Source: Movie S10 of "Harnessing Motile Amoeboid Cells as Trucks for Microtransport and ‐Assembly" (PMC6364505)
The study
The authors put cells of the social amoeba Dictyostelium discoideum together with small artificial objects, with or without a chemical attractant, and film how cells and objects behave. Starved Dictyostelium cells become responsive to the attractant cAMP.

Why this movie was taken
It tests objects much larger than a single cell, with a local source of attractant. Wild-type AX2 cells were starved for about 6 h in phosphate buffer, then mixed with flat pieces of SU-8 photoresist of different shapes (25 µm thick, about 100 to 250 µm across; the dark-edged angular shapes in the frames). They lie in buffer in a Petri dish. The glass micropipette entering from the right is filled with 100 µM cAMP. Single greyscale view, 4x magnification; no fluorescent marker is mentioned. One image was taken every 30 s; the printed clock is in hh:mm and runs from 00:00 to 12:55. Scale bar 500 µm.

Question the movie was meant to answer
How do the cells and the micro-objects behave over time near a cAMP-filled pipette?

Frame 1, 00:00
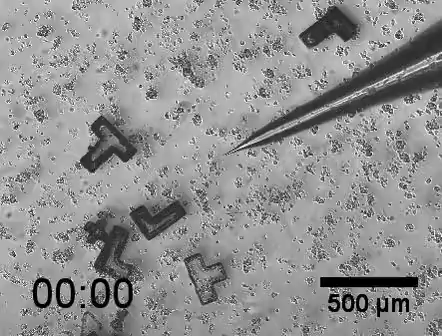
Starved Dictyostelium cells are switching from solitary feeding to collective development. From other work, about 6 h without food makes them express the cAMP receptor cAR1, adenylyl cyclase, secreted phosphodiesterase and cell-cell adhesion proteins. A cell that senses more cAMP on one side polymerises actin there and contracts myosin II at its rear, so it crawls up the gradient. It also secretes cAMP itself, relaying the signal to its neighbours, which normally draws cells into head-to-tail streams and then mounds.

The pipette supplies an artificial aggregation centre that competes with any the cells set up themselves. The SU-8 pieces are passive, and each is some ten or more cell lengths across. Dictyostelium adheres non-specifically to many surfaces, so the experiment asks whether cells that attach to a piece, singly or as a group, can exert enough traction to move it, and whether the gradient gives that motion a direction.

For now the population is unorganised: single cells and small clumps lie scattered across the dish, with no streams and no build-up at the pipette tip. The clumps probably reflect cohesion acquired during starvation. Some cells already lie against the pieces' edges, but one frame cannot show whether they are attached or pulling.

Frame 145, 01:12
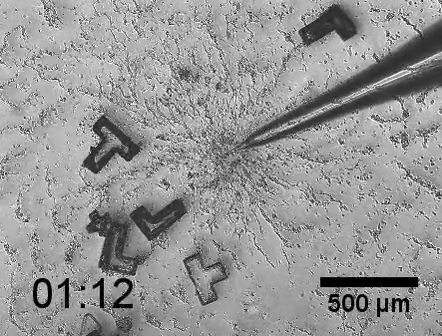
The pipette has become the aggregation centre. For the first half hour the cells mainly leave their clumps and spread over the dish as single cells, while the area around the tip stays nearly empty. By 00:48 cells nearby are elongated and point at the tip; they close the gap by 01:00, and by 01:12 they form a dense focus fed by radial files. This is what chemotaxis through cAR1 predicts, with actin-driven fronts facing the source. The files suggest that cells also follow one another, probably through relayed cAMP and cell-cell adhesion. Farther out, chains point in varied directions, perhaps because local signals dominate there.

The clumps' dispersal suggests loose contacts, perhaps left from suspension, rather than the firm developmental cohesion I proposed.

Most pieces have hardly moved, but the larger L-shaped piece and its small cross-shaped neighbour have shifted by a few cell lengths, and the nearby T slightly toward the tip. Attached cells probably pull or push them, but the gradient's role is unproven.

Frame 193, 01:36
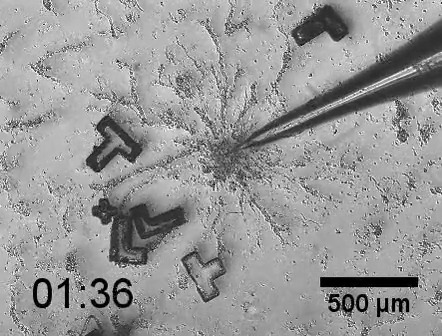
The aggregation field is breaking up from a nearly even halo of inward-moving cells into separate streams. The fine radial files of 01:12 have merged into fewer, thicker branches with cleared ground between them, and the focus at the tip has grown denser. This fits cells relaying cAMP and adhering head to tail, because a pipette gradient alone would not favour particular paths. To the right of the pipette, small clumps persist or tighten, perhaps as local centres competing with the tip.

The larger L and its cross-shaped neighbour move steadily, about 60–75 µm roughly toward the tip, at about 3 µm/min, slower than free cells typically crawl. Cells line the larger L's far edge, so they may be pushing as it blocks their path, though cells underneath could also pull. The larger L closes on the nearby lower L, which swings round, probably from contact plus its own cells. The upper L shifts about 40 µm toward an adjacent stream, only partly tipward, so local traction seems to matter as well as the gradient.

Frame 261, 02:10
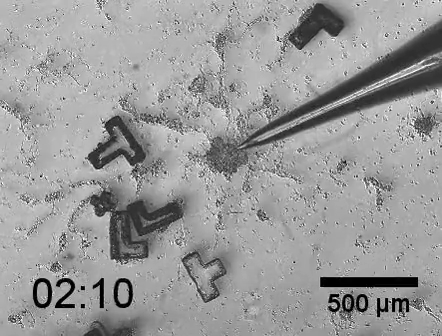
The pipette is losing its hold on the surrounding field as one large aggregation breaks into several. The cells at the tip compact from a feathery focus into a sharply bounded mound about 200 µm across, probably through cell-cell adhesion and cortical contraction. Meanwhile the streams thin and fragment, leaving gaps around the mound. Some segments round into clumps, the one right of the pipette becomes a dense aggregate, and a stream below the T detaches and gathers by the T's corner. Cells farther out now form curved chains ending at the cross-shaped piece. Local cAMP relay probably outcompetes the pipette there, whose steady output may desensitise receptors or be degraded by phosphodiesterase.

The cargo follows this local pattern: the cross moves about 40 µm, the larger L and the lower L beside it roughly 20–30 µm, now slower and not straight at the tip. The T turns slightly and shifts about 25 µm tipward, while the lower T stays put, arguing against bulk drift.

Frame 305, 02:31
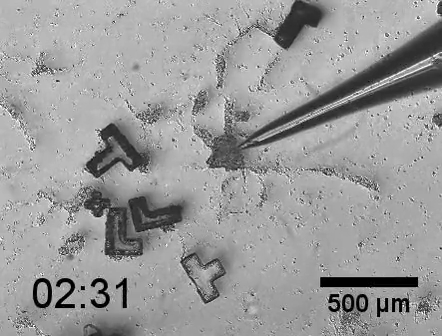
The cells are reconnecting around the tip mound, so my statement that the pipette was losing its hold was too strong: clumps to its right link into one curved stream, roughly 700 µm long, joined to the mound, which changes from round to angular as streams attach. Elsewhere fragmentation continues. The stream passing above the T breaks near 02:24; its inner part stays with the mound, while the outer part gathers into a clump. The dense aggregate right of the pipette tightens and moves away, probably as its own centre.

The upper L now gives the clearest sign of pulling: a strand linking its corner to a curved stream looks straight and taut, and the piece swings and shifts about 100 µm toward it, faster late on. Adherent cells probably transmit myosin-driven traction along the strand, though cells underneath could contribute.

Local pull still rules: the cross moves about 30 µm away from the tip and the larger L a similar distance, mostly sideways, opening a gap to the lower L. The T shifts about 45 µm, also away from the tip overall, as the clump packs against its corner. The lower T barely moves.

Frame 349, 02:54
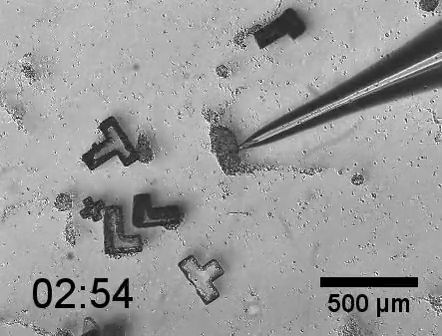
The aggregation field is resolving from streams into separate compact bodies. At the tip, cells draw stream remnants in, and the star-shaped mound closes into a smooth, elongated mass, probably through adhesion and cortical contraction. The right-hand stream drains inward but loses its outer end, which rounds into its own small aggregate after about 02:43, so its reconnection was only partial.

The upper stream also divides: one part rounds up, while cells linking it to the upper L gather at the L's corner. The L moves roughly 90 µm toward them and turns. Its outline narrows around 02:43–02:46, then broadens with its foot on the same side, so it probably tipped onto an edge and settled back rather than flipping. Pulling at one end could supply that torque, though pushing from below is possible.

The clump above the T migrates to its corner and merges with cells there; the T shifts about 35 µm, mostly sideways rather than toward or away from the tip. Cells massed against the cross round into a separate clump, and the cross turns and shifts about 30–40 µm away from the tip.

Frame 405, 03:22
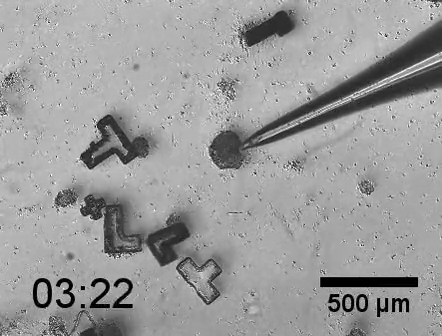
Cells attached to the lower L turn it right over. It rises to an almost edge-on bar by 03:07–03:12, then falls within about ten minutes with its short arm on the opposite side, reversed in handedness. A clump stays at the end of the long arm throughout, so it probably levered the piece by adhesion and myosin-driven contraction, with the touching larger L perhaps a pivot. SU-8 is only slightly denser than buffer, so the force needed is probably just nanonewtons. The lower L ends about 75 µm farther from the tip, so this work was not directed up the pipette gradient.

Meanwhile the tip cells round into a compact mound about 175 µm across. The right-hand stream partly drains into it and leaves a small clump behind. The aggregate above the tip loosens and stretches toward the mound, then regathers, so smaller aggregates remain reversible. Cells at the T's corner compact and the clump beside the cross absorbs its neighbours, yet both pieces barely move: attachment alone does not ensure transport.

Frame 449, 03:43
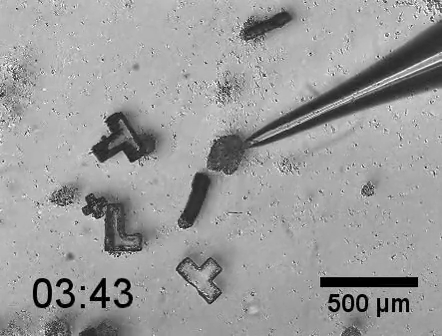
The cells anchored to the lower L now swing it end over end, which moves it much farther than they could drag it. Their clump stays within about 50 µm of one spot while the L foreshortens at 03:25. By 03:30 the L lies on the clump's other side, its centre some 200 µm nearer the tip. That is faster than these cells typically crawl, so a small contraction or rolling of the clump at one end was probably amplified by leverage. The L then tips onto its edge and ends almost touching the tip mound. It has left the larger L, so that contact is not needed as a pivot. The tipward outcome fits attraction, but could reflect which way an unstable piece fell.

Cells along the upper L raise it toward edge-on, and the T tilts and shifts about 50 µm tipward, mostly after 03:40, as its clump spreads. The lower T stays still, arguing against flow. Small aggregates loosen and regather, perhaps with cAMP pulses.

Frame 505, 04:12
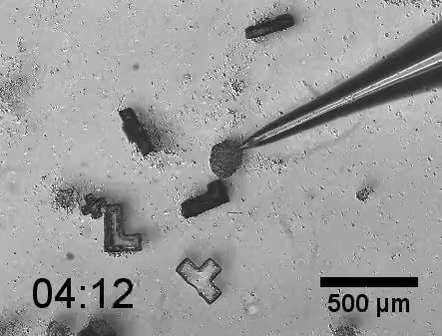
Cells attached to the lower L now rock and roll it beside the tip mound instead of dragging it steadily. By 03:48 it has pivoted about 40° around the clump at one end, taking its free end out from beside the mound. It then turns about its long axis: the foot projects away from the mound at 03:58, disappears edge-on, and by 04:12 projects toward the mound, apparently touching it. By then the clump no longer stands out, so cells may have spread along or beneath the piece. Shifting adhesion and contraction could supply these torques, but attraction to the mound isn't established.

The T rises from tilted to nearly edge-on with its crossbar almost in place, while its clump loosens into a halo. A compact clump is therefore not needed to hold a piece up; cells underneath probably contribute.

Aggregates above and right of the mound loosen too, with some cells strung toward it, while the lobed mound rounds up. The mound's cAMP may be outcompeting these small centres.

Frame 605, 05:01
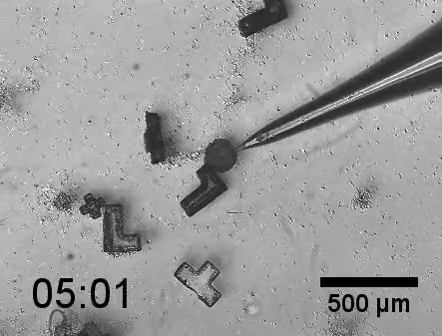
The tip cells behave increasingly as one cohesive tissue that joins to its cargo. The mound closes from an oval into a smooth, nearly spherical body about 165 µm across, probably through adhesion and cortical tension. It shifts about 30 µm off the pipette tip, so it does not simply track the source. The lower L opens from steeply tilted to flatter, mostly by 04:37, and its foot now abuts or overlaps the mound. Its far end hardly moves, which suggests adhesion and traction at the foot, though it may partly have toppled.

The T rocks: its stem swings out by 04:28, then foreshortens again. Meanwhile loose cells condense into a stream linking its lower corner to the mound, and the T moves about 100 µm moundward at roughly 3 µm/min. Its upper end swings farther than the linked corner, so cells alongside or beneath probably contribute.

The strand above the mound detaches, leaving its cells strung toward the upper L, which tips open. This weakens my idea that the mound was capturing those cells.

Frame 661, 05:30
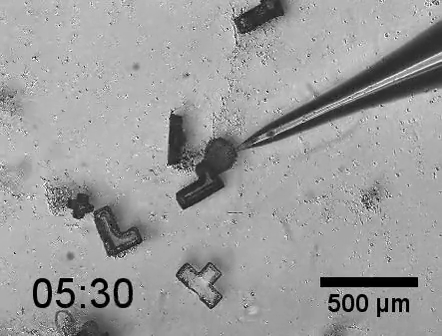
The mound and the cells beside the T appear to draw the T in by rolling it. Its stem leans away from the mound until about 05:16, is nearly upright by 05:21, and leans moundward by 05:25. The whole piece advances roughly 110 µm, about 4 µm/min. The link to the mound loosens and then regathers into a dense patch at the lower corner, so cells there probably pull while others beneath help tip the piece. By 05:30 the mound bulges over the lower L's foot, probably as cells spread onto it.

The cross goes the opposite way, about 60 µm toward its own clump and mostly after 05:16, as that clump loosens from a compact ball. The larger L beside it pivots about 20°, its end nearest the cross moving most. Cells probably couple the two mechanically. With the lower T still, these opposed motions again favour local traction over flow or one global gradient.

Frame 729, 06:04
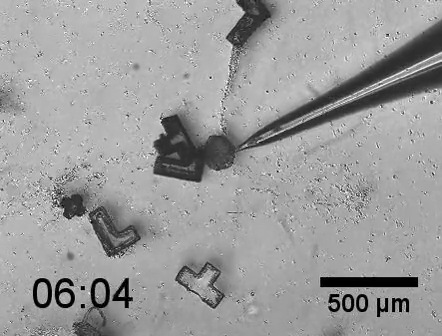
The tip mound is gathering its cargo into one cell-linked assembly. The cells by the T draw its lower end about 100 µm moundward, mostly by 05:46, while its upper end stays almost in place. Its stem swings back to the side away from the mound, so approach doesn't require steady rolling toward it. The L, held at its foot, swings about 40° around the nearly stationary mound until it touches or overlaps the T. Cells at both contacts probably pull, though the pieces may also push each other.

Above, scattered cells condense by about 05:42 into a narrow strand joining the mound to the upper L, which tips open and moves roughly 75 µm moundward. This revives the capture idea I weakened at 05:01, with chemotaxis and contraction along the strand probably sharing the work.

The right-hand aggregate and the clump beside the cross disperse instead; the cross moves about 40 µm farther away. The lower T still does not travel, but it turns by a further 8° or so, continuing a slow pivot that adds up to roughly 30° since 01:12, so it is not wholly inert either.

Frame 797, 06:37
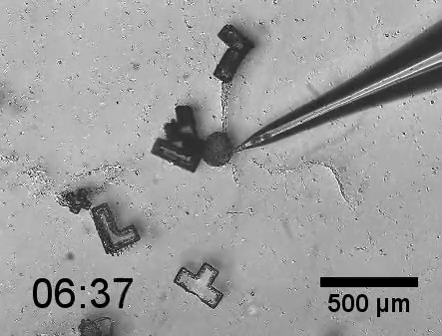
The cells linking the upper L to the mound carry it about 190 µm moundward. Most of this comes by 06:21, at roughly 10 µm/min, close to the speed of a crawling cell. The strand is visibly interrupted at 06:09, yet the L is already advancing, so a continuous cable pulled by the mound isn't needed. Cells at its leading end, and perhaps beneath it, probably grip the dish and haul it while following cAMP. The strand rejoins by 06:15 and later narrows and straightens, but the L then slows to about 2 µm/min, so a taut link does not by itself mean fast transport.

At the mound, the T and lower L rotate together by about 15°, behaving as one cell-bonded unit.

The right-hand cells whose dispersal I reported at 06:04 condense from about 06:15 into a curved stream leading toward the mound, so that dispersal was probably a step in re-recruitment. Cells around the cross also string out into chains as it reverses, shifting roughly 40 µm tipward. The lower T stays put.

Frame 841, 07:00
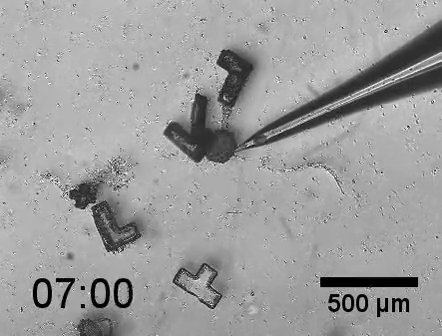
The cells linking the upper L to the mound start hauling again, bringing it about 125 µm moundward. The L moves at roughly 6–10 µm/min until 06:52, then about 3 µm/min. The strand halves in length and grows broader and looser, as expected if cells shorten it by myosin-driven contraction or pile inward by crawling. The slowing I saw at 06:37 was therefore a pause, perhaps as adhesions reset or cAMP signalling fluctuated.

Cells on the mound's other side swing the T and lower L together by another 15° or so, moving them toward the strand side. The T also rolls on its own until its stem is hidden by 07:00, so the cells couple these pieces flexibly, not as the rigid unit I implied.

The right-hand stream draws its tail in and briefly reaches the mound, but its inner end loosens again by 07:00. Beside the cross, chained cells spread into a loose patch on its tipward side as it advances 35–40 µm, mostly after 06:52; these cells may be leading it. The lower T stays still.

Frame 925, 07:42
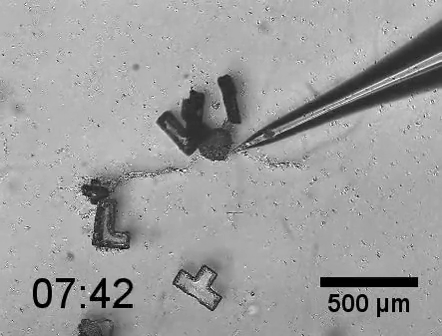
The mound is extending its recruitment to the cross. The loose cells beside the cross reach moundward, form a thin stream that touches the mound by 07:21, then thicken it into a denser cord with a sparse inner end. Relayed cAMP and head-to-tail adhesion probably drive this. The cross follows, moving roughly 60 µm tipward, supporting my guess that these cells lead it. At only about 1.5 µm/min, most stream traffic is not hauling cargo. The adjoining L pivots nearly 30°, its near end going with the cross and its far end the opposite way, as a pull at one end would produce.

Cells at the upper L tip it onto its edge by 07:07 and draw it about 100 µm closer, mostly by 07:13; its upper end then swings around the nearly fixed lower end, which cells probably anchor. The T rolls, showing its stem first toward the upper L, then on the opposite side. After about 07:20 the mound shifts about 40 µm off the pipette, carrying its cargo, perhaps through unequal pulls. The right-hand stream shortens; the lower T stays still.

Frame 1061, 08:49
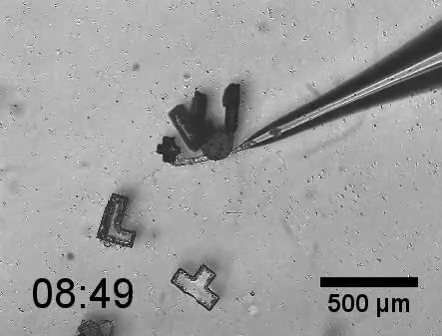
The cells of the stream have now become an effective tow line, bringing the cross about 425 µm to the mound's doorstep. The cross advances at 3–4 µm/min until 08:04, then at about 7–9 µm/min as it separates from the larger L. That L pivots along with it until about 08:16, then stops, supporting mechanical coupling and suggesting that it acted as a brake. The cells around the cross clear into the cord, which narrows, straightens and shortens; inward crawling, adhesion and myosin-driven contraction probably share the work.

The stream's cells hold the cross on edge by 08:27. It reopens by 08:49, swung beside the lower L, so part of its fast final advance, over 100 µm in ten minutes, is probably toppling.

The right-hand stream disappears by about 08:16, its cells probably absorbed. Cells draw the upper L's lower end to the mound and roll its foot into view by 08:39, while the T and lower L pack closer. The lower T barely moves.

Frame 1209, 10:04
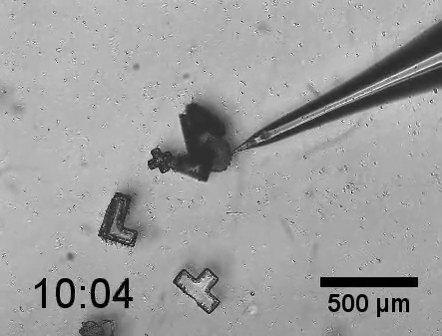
The cells keep the tip assembly together but lose their direct link to the cross. By 09:03 the cord has parted, leaving one cell tuft on the cross and the rest at the mound. The cross doesn't snap back, so it was probably anchored or the cord carried little tension. Its tuft then rounds into a compact clump, probably through cohesion and cortical contraction, while the cross flattens and shifts about 60 µm away, mostly after 09:27. My tow line was therefore temporary, and the cross was not yet securely captured.

At the mound, cells pull or tip the upper L across the gap onto the T by 09:15–09:27, packing the pieces into a bundle. The lower L swings roughly 30°, mostly after 09:51, and its outer end reaches the cross's clump. Cells on either side could have pulled it there, or it may have toppled as their grip shifted.

The larger L and lower T barely move: cargo without strong cell links stays put.

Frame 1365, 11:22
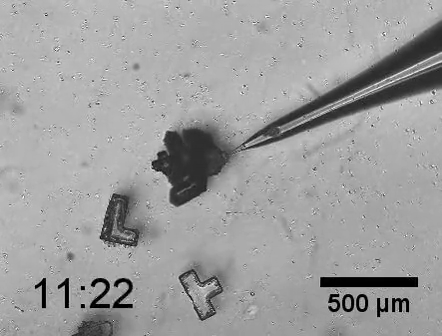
The cells are folding their cargo into one compact bundle and recapturing the cross. The two upper pieces first part into a V, one tipping edge-on by 10:30, so cell grip on them was still loose. From about 10:43 their free ends draw in by roughly 130 µm and their outlines foreshorten, probably because cells pull at their bases and tilt them up. The mound meanwhile changes from round to a shape tapering toward the pipette tip, suggesting tension between adhesion there and the load.

The lower L swings off the cross by 10:55, exposing the round clump between them. That clump merges with the bundle by 11:09, and the cross then abuts or overlaps it, having moved only about 20 µm. The bundle's cells largely closed the gap by rearranging, rather than towing the cross in.

The lower T turns about 20°, mostly after 10:45, reversing its earlier slow pivot, without a visible stream, so my claim that weakly linked cargo stays put was too strong; a few cells alongside or beneath may suffice.

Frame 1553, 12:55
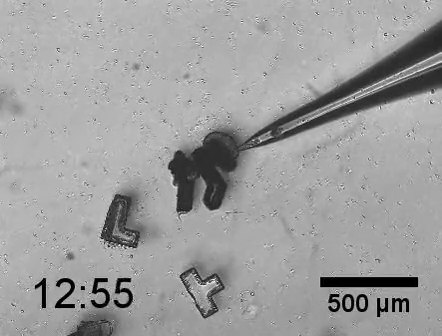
The cells keep their cargo gathered at the tip, but the compact bundle I described at 11:22 proves temporary. The two upper free ends fold in by 11:37–11:54, while the mound's taper closes into a smooth dome beside the pipette, probably through cortical tension as the load shifts off it. The cross moves roughly 75–100 µm with the bundle toward the tip side, about half of it by 11:54 and most by 12:10, so its recapture holds.

The packing then changes little until about 12:24. By 12:40 a gap opens between two bars projecting away from the tip, and by 12:55 they splay apart while a piece overlaps the mound. Cells probably hold them at one end, so shifting adhesion lets them pivot or topple.

The mound, about 170 µm across, forms no visible slug or stalk some 19 h into starvation. From other work, unstirred submerged cells need raised oxygen to make tight aggregates and complete differentiation (PMC3515798), so submersion could account for this. Many scattered cells remain unrecruited, and the larger L and lower T barely move. Capture therefore depends on local cell links, with the gradient mainly setting where cells gather.

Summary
Starved Dictyostelium cells gather by chemotaxis and probably by cAMP relay, then grip and pull passive cargo. At 00:00 cells and loose clumps are scattered. By 01:12 they converge on the pipette tip, by 01:36 they form streams, and by 02:54 the centre is compacting while separate aggregates form elsewhere.

Cells attached to the pieces then drag, tip and swing them. The lower L turns over by 03:22, swings to the mound's edge by 03:43 and appears to touch it from about 04:12. The T is drawn in from about 04:37 to 06:04, and the upper L from about 05:46 to 07:13. A cell cord tows the cross to the mound by 08:49, loses it by 09:03, and the bundle recaptures it around 11:09.

By 12:55 about four pieces lie around one mound, though overlap makes their identities partly inferred. Adhesion and myosin-driven contraction probably supply the force. Free pieces move in bouts, sometimes away from the tip, so local cell links seem to steer each piece while the pipette sets the main gathering point.

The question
The movie answers it partly. It clearly shows cells aggregating at the cAMP pipette (01:12–01:36) and pieces much larger than a cell moving and collecting there (compare 00:00, 05:01, 07:42 and 12:55). The upper L ends roughly 900 µm from its start, and the T and cross about 500 µm from theirs. Cell links accompany much of this (02:31, 06:37, 07:42–08:49). The lower T shifts only about 60 µm, turning some 30° and back, and the larger L about 150 µm, which argues against bulk flow.

What it cannot show is that the gradient itself directs the cargo: there is no cAMP-free pipette or cell-free control for these pieces, relayed signals are invisible, and cells beneath pieces are hidden. In the paper's movie of 10 µm beads alone, beads stay within about 1 µm of their places for 90 min, which fits cells as the movers but tests much smaller objects.

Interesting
1. Cells tip, flip and swing pieces as well as dragging them (03:07–03:43, 04:12, 05:16–05:25). Contraction at one end may be amplified by leverage. I am confident of the reorientation, less so of its cause. Side-view imaging of F-actin- and myosin-labelled cells, with myosin II-null cells for comparison, would test it.

2. The upper L moves while its strand is interrupted (06:09), and slows once the strand looks straight (06:37). Cells gripping the piece may haul it themselves, with streams mainly guiding them. I am moderately sure, since thin or hidden links could be missed. Laser-cutting strands, traction-force microscopy and cell-cell adhesion mutants would separate the two.

3. The mound stays compact without a visible slug or stalk about 19 h into starvation, while many cells remain unrecruited. Low oxygen under buffer (known to limit submerged development, PMC3515798), constant cAMP or cargo load might hold it back, and the loose cells might be less responsive. I am sure of the appearance but not the cause. Cargo-free mounds, removing the pipette or buffer, raising oxygen, and prestalk/prespore and cAMP reporters would test this.

